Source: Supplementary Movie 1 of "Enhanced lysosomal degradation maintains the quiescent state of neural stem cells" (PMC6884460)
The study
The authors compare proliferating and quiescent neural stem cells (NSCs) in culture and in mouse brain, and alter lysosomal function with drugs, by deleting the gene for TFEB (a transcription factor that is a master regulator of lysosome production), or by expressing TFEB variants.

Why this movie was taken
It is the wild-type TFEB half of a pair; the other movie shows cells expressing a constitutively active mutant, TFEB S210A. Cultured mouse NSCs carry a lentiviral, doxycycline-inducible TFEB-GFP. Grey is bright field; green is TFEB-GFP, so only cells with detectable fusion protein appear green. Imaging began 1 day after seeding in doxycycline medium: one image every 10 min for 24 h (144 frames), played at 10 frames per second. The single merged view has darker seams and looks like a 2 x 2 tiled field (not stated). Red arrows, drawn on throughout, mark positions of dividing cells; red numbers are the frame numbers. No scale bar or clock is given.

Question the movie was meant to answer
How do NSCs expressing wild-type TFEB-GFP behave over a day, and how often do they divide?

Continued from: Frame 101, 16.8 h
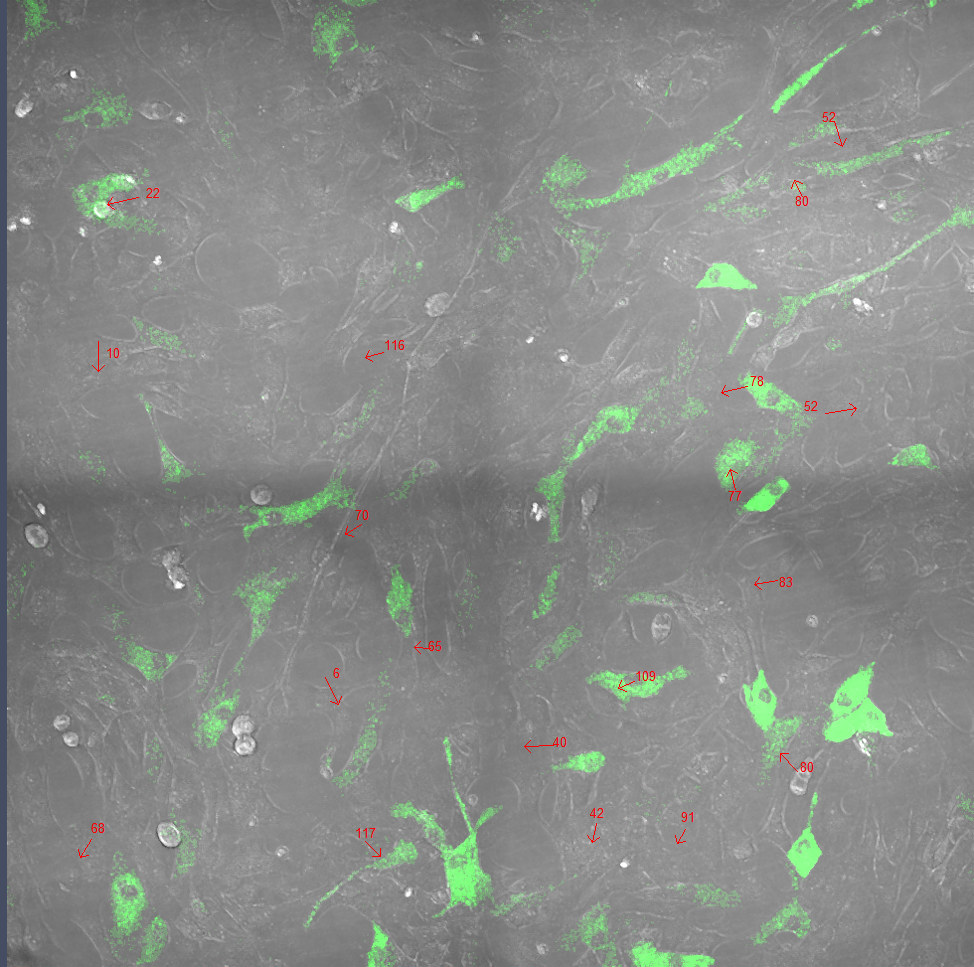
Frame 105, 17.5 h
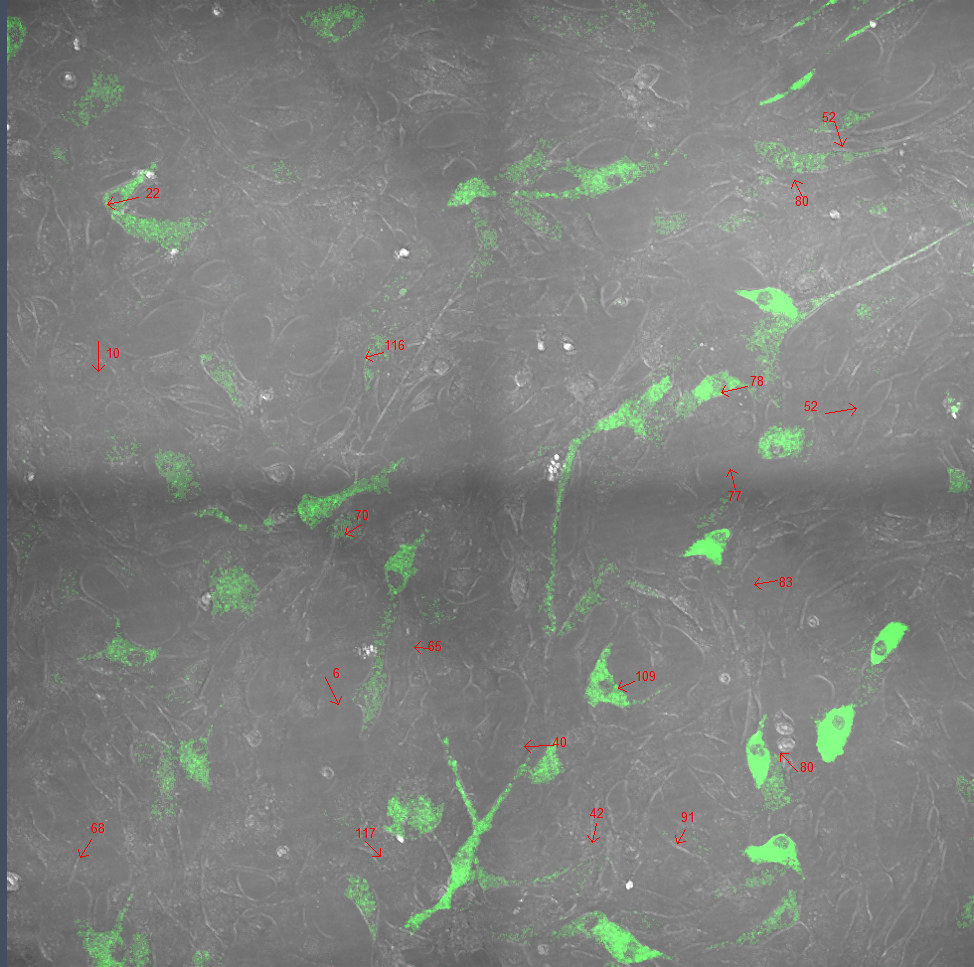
The culture continues to divide through its TFEB-GFP-negative cells, and three cases show how fast exit from mitosis is. The barred cell above arrow 109 elongates, with a furrowed, banded outline, by 17.0 h and has nearly lost that form at 17.1 h, supporting the earlier reading of late mitosis. A cell left of arrow 78 is round at 17.1 h, paired at 17.3 h and gone as a pair by 17.5 h. Beside the lower arrow 80, another rounds by 17.3 h and is two cells ten minutes later.

The strongest expressers migrate instead. The two overlapping arrow 80 cells slide apart, each with a dark nucleus; this ends their contact and again speaks against mitosis, with TFEB still mainly cytoplasmic. Near arrow 117, two distinct expressing cells converge into a lobed clump, an encounter rather than a division. The arrow 109 cell folds into an angular form around a dark nucleus, so it is still in interphase.

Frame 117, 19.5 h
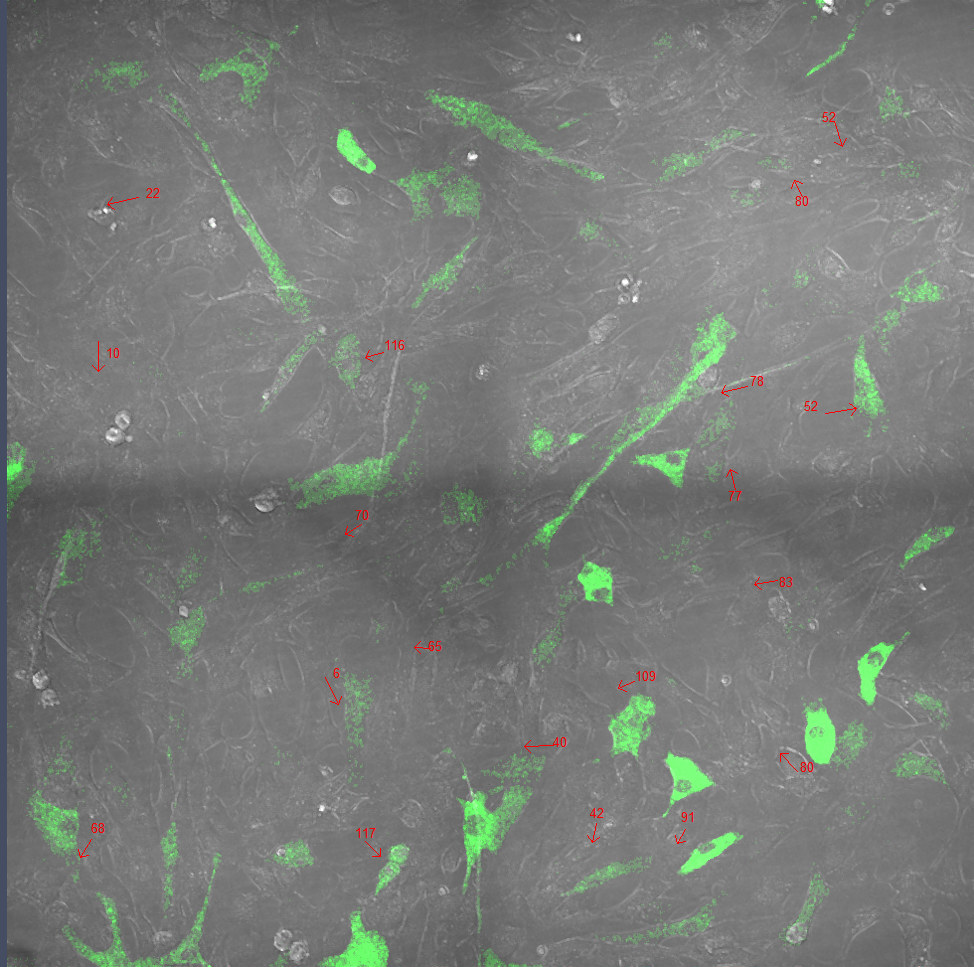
Cells carrying TFEB-GFP return to dividing, ending the lull among the clearly expressing cells. The arrow 109 cell still has a dark nucleus at 17.6 h, loses it as it draws in to a compact triangle at 17.8 h, is a signal-filled disc at 17.9 h and two small, round, expressing cells by 18.1 h. Both daughters show darker nuclei again at 18.3 h, so TFEB-GFP is excluded within about ten minutes of cleavage, and only about 40 minutes separate the last interphase nucleus from the first new ones. They remain in contact at 19.5 h.

Two fainter cells follow. At arrow 116, one rounds by 19.1 h and is two daughters with speckled signal at 19.3 h, already flattening at 19.5 h. At arrow 117, an elongated cell is compact at 19.1 h, round and refractile at 19.3 h, and two-lobed at 19.5 h, just past cleavage.

A bright cell from the arrow 80 group meets another near arrow 91 around 18.1 h and they separate by 19.1 h, another encounter. Nuclei remain dark in resolvable bright cells, so wild-type TFEB stays mainly cytoplasmic. Non-expressing cells also keep dividing, with new pairs near arrow 10 and at the lower edge.

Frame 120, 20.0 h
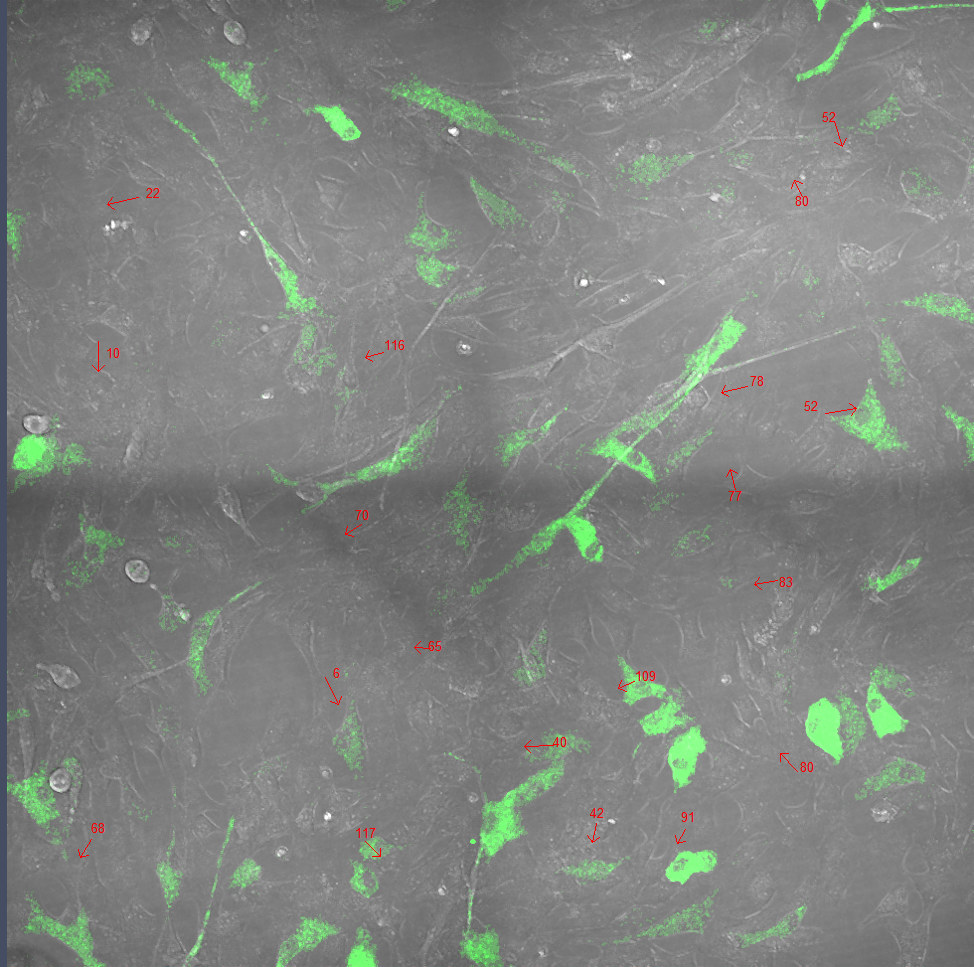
The arrow 109 daughters now behave as independent migrating cells, about two hours after their division. They slide lengthwise, separate into two bodies by 19.8 h, and the lower one then meets the bright neighbour that was already beside them. The resulting chain of three is therefore an encounter. As they uncover each other, darker central areas show again, so their nuclei still exclude most TFEB-GFP. At arrow 117, the two daughters come apart and flatten, one with a dark nucleus within half an hour of cleavage, so restraint is re-established in a fainter cell too.

The bright cell in the middle of the culture crawls up to the long strap and touches it, its dark nucleus toward the rear. Another bright cell, above arrow 116, rounds by 19.8 h and re-elongates by 20.0 h without a visible pair, so rounding alone does not establish mitosis. Just below it, a cell without detectable TFEB-GFP goes from round to paired in ten minutes and flattens in the next ten; several others have newly rounded.

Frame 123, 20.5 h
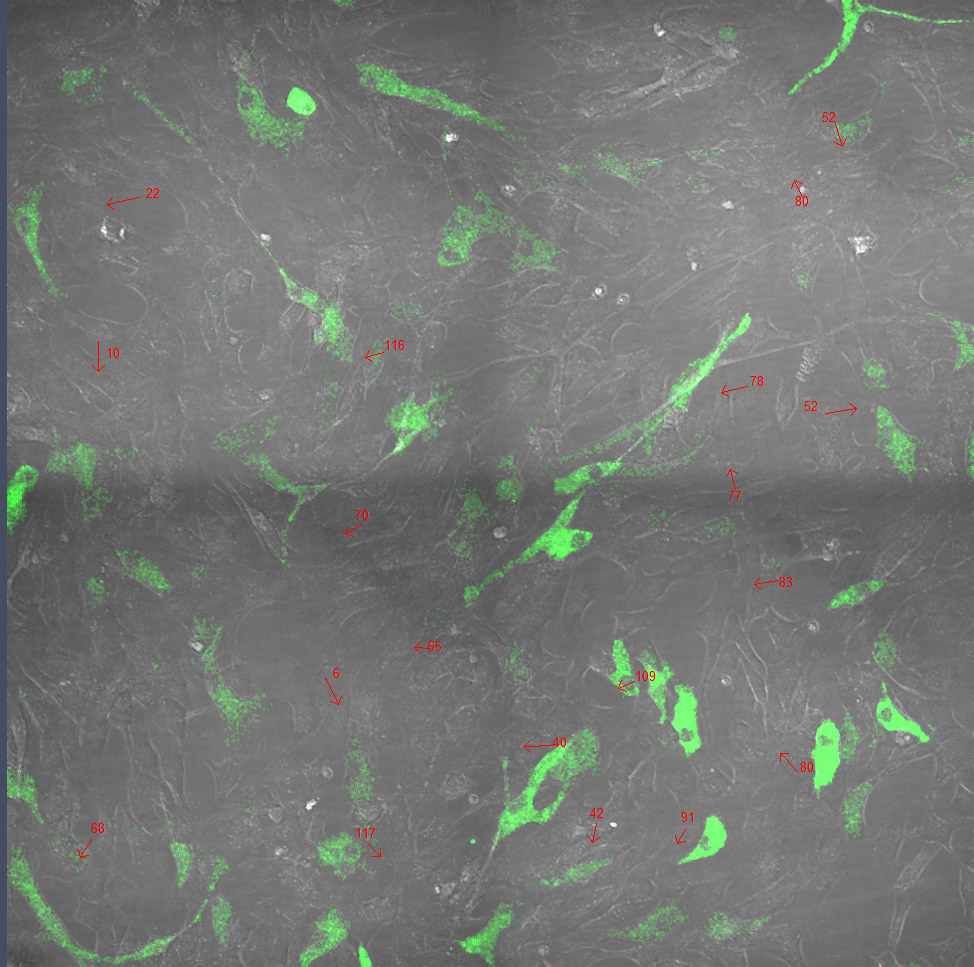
The chain of three at arrow 109 breaks up as its members keep migrating. The two daughters and their bright neighbour are clearly separate by 20.5 h, supporting the earlier reading of an encounter. Dark nuclei show in the upper daughter and the neighbour, so cytoplasmic restraint of TFEB probably persists more than two hours after that division.

Elsewhere, the lower part of the central strap narrows to a fine strand, as a retracting or stretched process would, with its broader end resting against the bright cell that had crawled up to it. A second expressing cell, which lay across the strap with its own dark nucleus at 20.0 h, slides down past this narrow part, so the gap it leaves is not a clean break. Near arrow 40, an expressing cell puts out a side branch that seems to close a loop; the hollow is probably a gap between processes or cells, not a nucleus.

Several TFEB-GFP-negative cells divide nearly together: left of arrow 6, above arrow 68 and at the top, rounded cells are pairs by 20.1 h and lose that form by 20.3 h. The bright expressing cell at the upper left rounds again by 20.5 h, perhaps entering mitosis this time.

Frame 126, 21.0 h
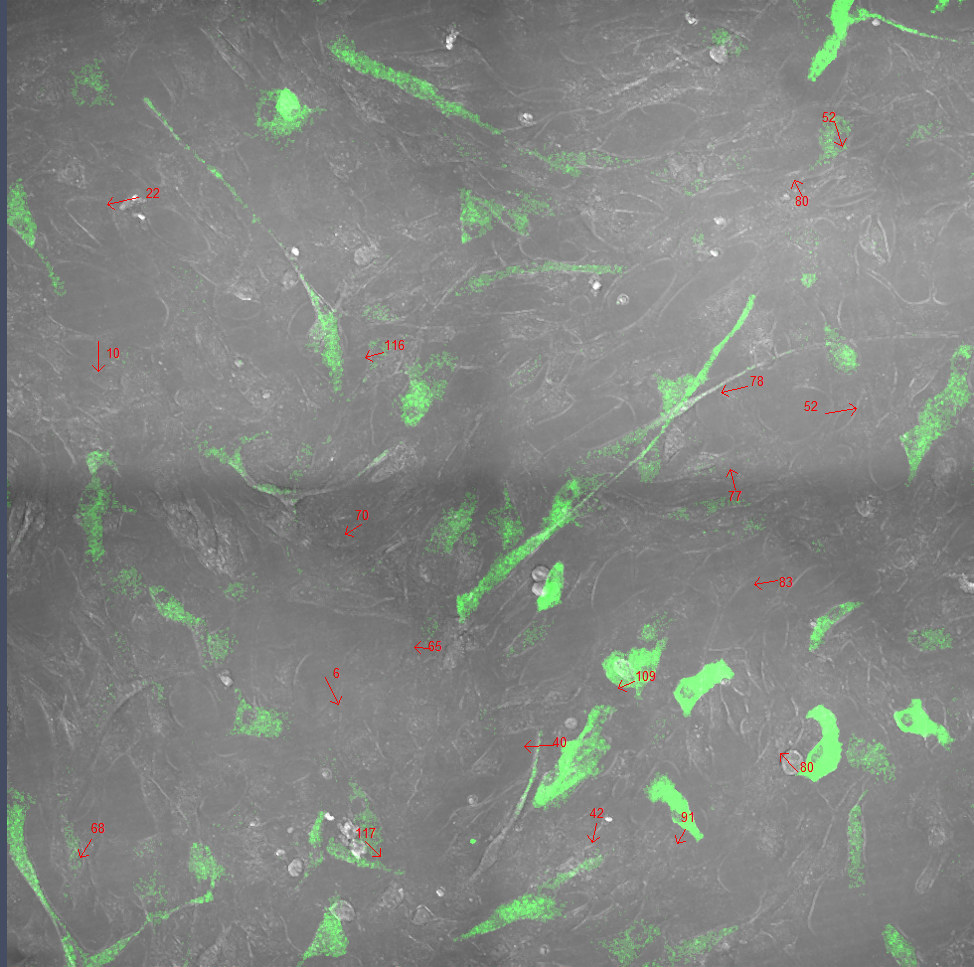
The TFEB-GFP expressers keep migrating, and their outlines now bend around rounded neighbours. The middle bright cell leaves the long strap by 20.6 h, ending that contact. Beside it, a cell without detectable TFEB-GFP is round at 20.8 h and a pair by 21.0 h, most simply a division. The two arrow 109 daughters come together again around a rounded non-expressing cell, so the pale hollow there is probably that cell rather than a nucleus. At arrow 80, a bright cell curves into a crescent beside another rounded cell, perhaps pushed aside or crawling around it.

At arrow 40, the loop closes up by 20.8 h, supporting a gap rather than a nucleus. The bright upper-left cell becomes less evenly rounded over a dim neighbour without a visible pair, so this second rounding still does not establish mitosis.

At arrow 117, a cell without detectable TFEB-GFP draws up by 20.6 h, is sharply round at 20.8 h and becomes a lumpy, refractile, roughly two-part cluster at 21.0 h. That sequence and pace suit a division with strong surface blebbing; death is the alternative. Dark nuclei persist in resolvable bright cells, so TFEB remains mainly cytoplasmic.

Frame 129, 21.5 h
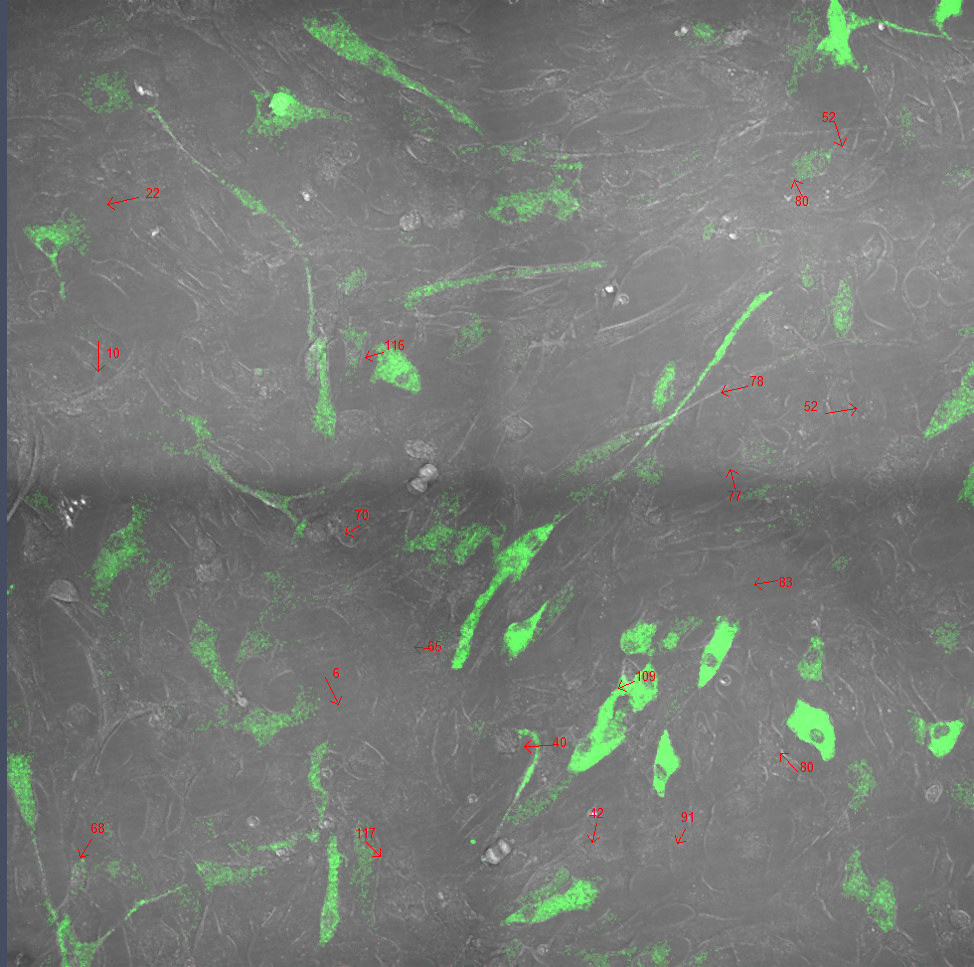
The two bright expressers that were bent around rounded neighbours relax as those neighbours re-spread or shift, so their curved shapes were probably imposed by crowding. At arrow 80, the rounded TFEB-GFP-negative cell becomes lumpy, perhaps cleaving, at 21.1 h and has flattened by 21.3 h; the crescent beside it then broadens around a clear dark nucleus. At arrow 109, the daughters separate by 21.3 h, exposing the pale cell between them, and the lower one presses against its bright neighbour again.

Non-expressing cells keep dividing. One left of arrow 70 goes from round to paired to flattened in about twenty minutes, another above that arrow is a pair by 21.5 h, and one below arrow 40 is banded and probably cleaving.

The bright upper-left body stays compact for about an hour without daughters, so mitosis looks less certain; stress is possible. The refractile cluster at arrow 117 gives way within ten minutes to a low, fading rounded form. Because it came from a cell that rounded in place, a blebbing cell re-spreading after mitosis is likelier than loose debris, although no daughters can be followed. Resolvable nuclei still exclude most TFEB.

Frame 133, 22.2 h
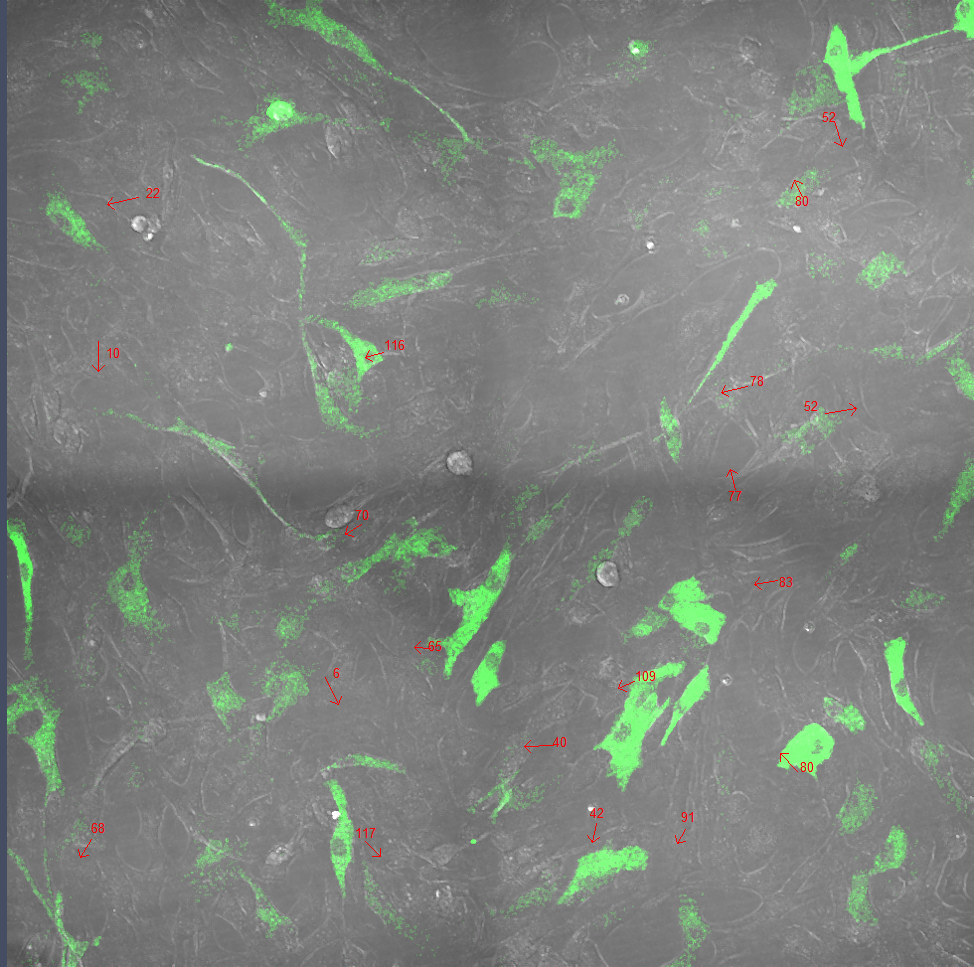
The brightest TFEB-GFP expressers keep crawling and regrouping. At arrow 109, bright cells slide over one another into a broad sheet with darker nuclei still visible, while a bright cell from nearby broadens and joins two others by 22.0 h. All were distinct beforehand, so these are encounters. The arrow 80 cell also becomes compact, but its nucleus stays dark, arguing against mitosis and for continued cytoplasmic restraint of TFEB. To its right, another expresser turns from compact to spindle-shaped by 21.8 h, again a fast shape change without division.

Cells lacking detectable TFEB-GFP still cycle: left of arrow 6, one is round at 21.7 h, paired at 21.8 h and flattened by 22.0 h. Left of arrow 83, another rounds within the last ten minutes, probably entering mitosis.

The bright upper-left body has now stayed compact for well over an hour without daughters, far longer than the divisions resolved here. Normal mitosis is therefore unlikely; arrest, stress or death remain possible.

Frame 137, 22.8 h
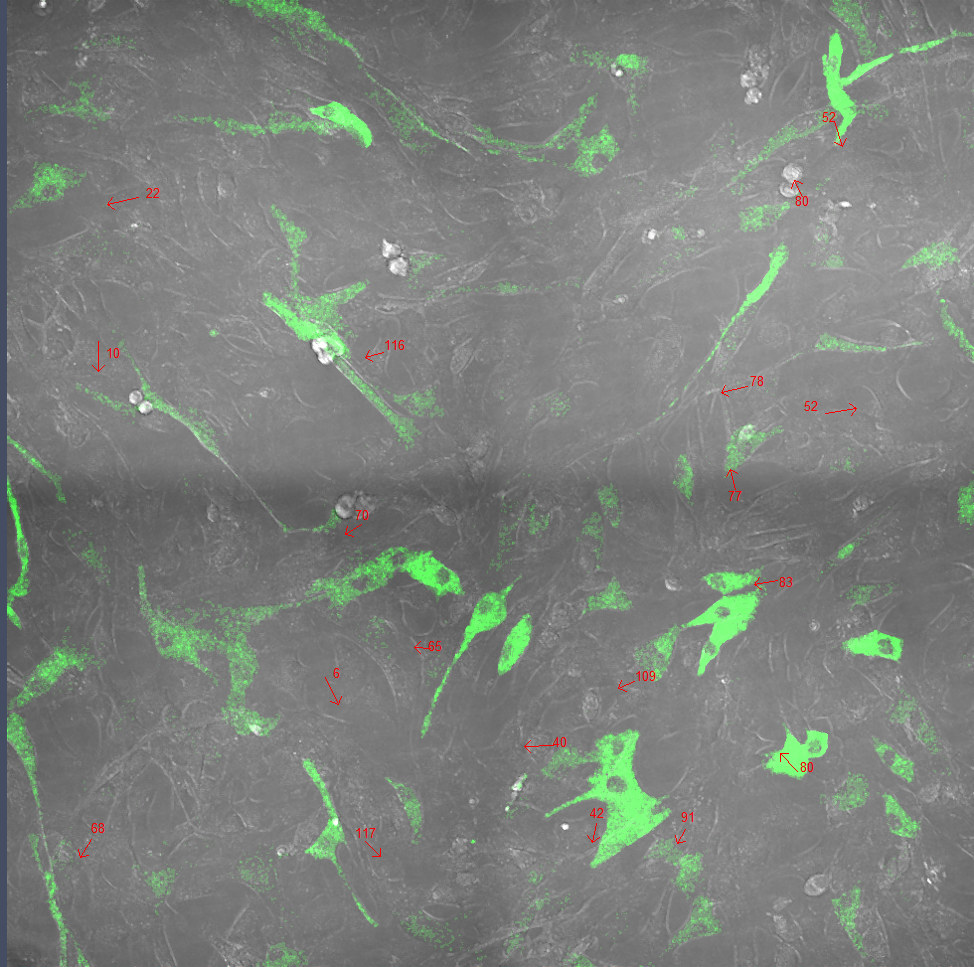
The culture enters another burst of mitosis, in cells without detectable TFEB-GFP. The rounded cell left of arrow 83 becomes a pair by 22.5 h and loses that form by 22.7 h. Other rounded cells, near arrow 10, around arrow 116 and at the upper arrow 80, are pairs by 22.8 h. Beside the lower arrow 52, a refractile round cell at 22.5 h is a pair at 22.7 h. It lies over a flat expressing cell that stays intact throughout, so the scattered signal on the pair is probably the neighbour's.

An expressing cell may be dying. The slender one beside arrow 40 crumples into refractile, blebbing fragments at 22.3 h and shrinks to a short dense remnant by 22.8 h, with no rounding or daughters. Apoptosis would look like this, but nothing here reports its cause.

The bright upper-left body re-spreads within ten minutes and later elongates, so arrest or death, which I had raised for it, now looks unlikely. Near arrow 65, two overlapping bright cells with separate nuclei part, one joining fainter cells near arrow 70. The arrow 109 cells slide down to merge visually with the arrow 42 cell, while their neighbour joins the arrow 83 group. Dark nuclei persist throughout, so these contacts do not visibly release TFEB from the cytoplasm.

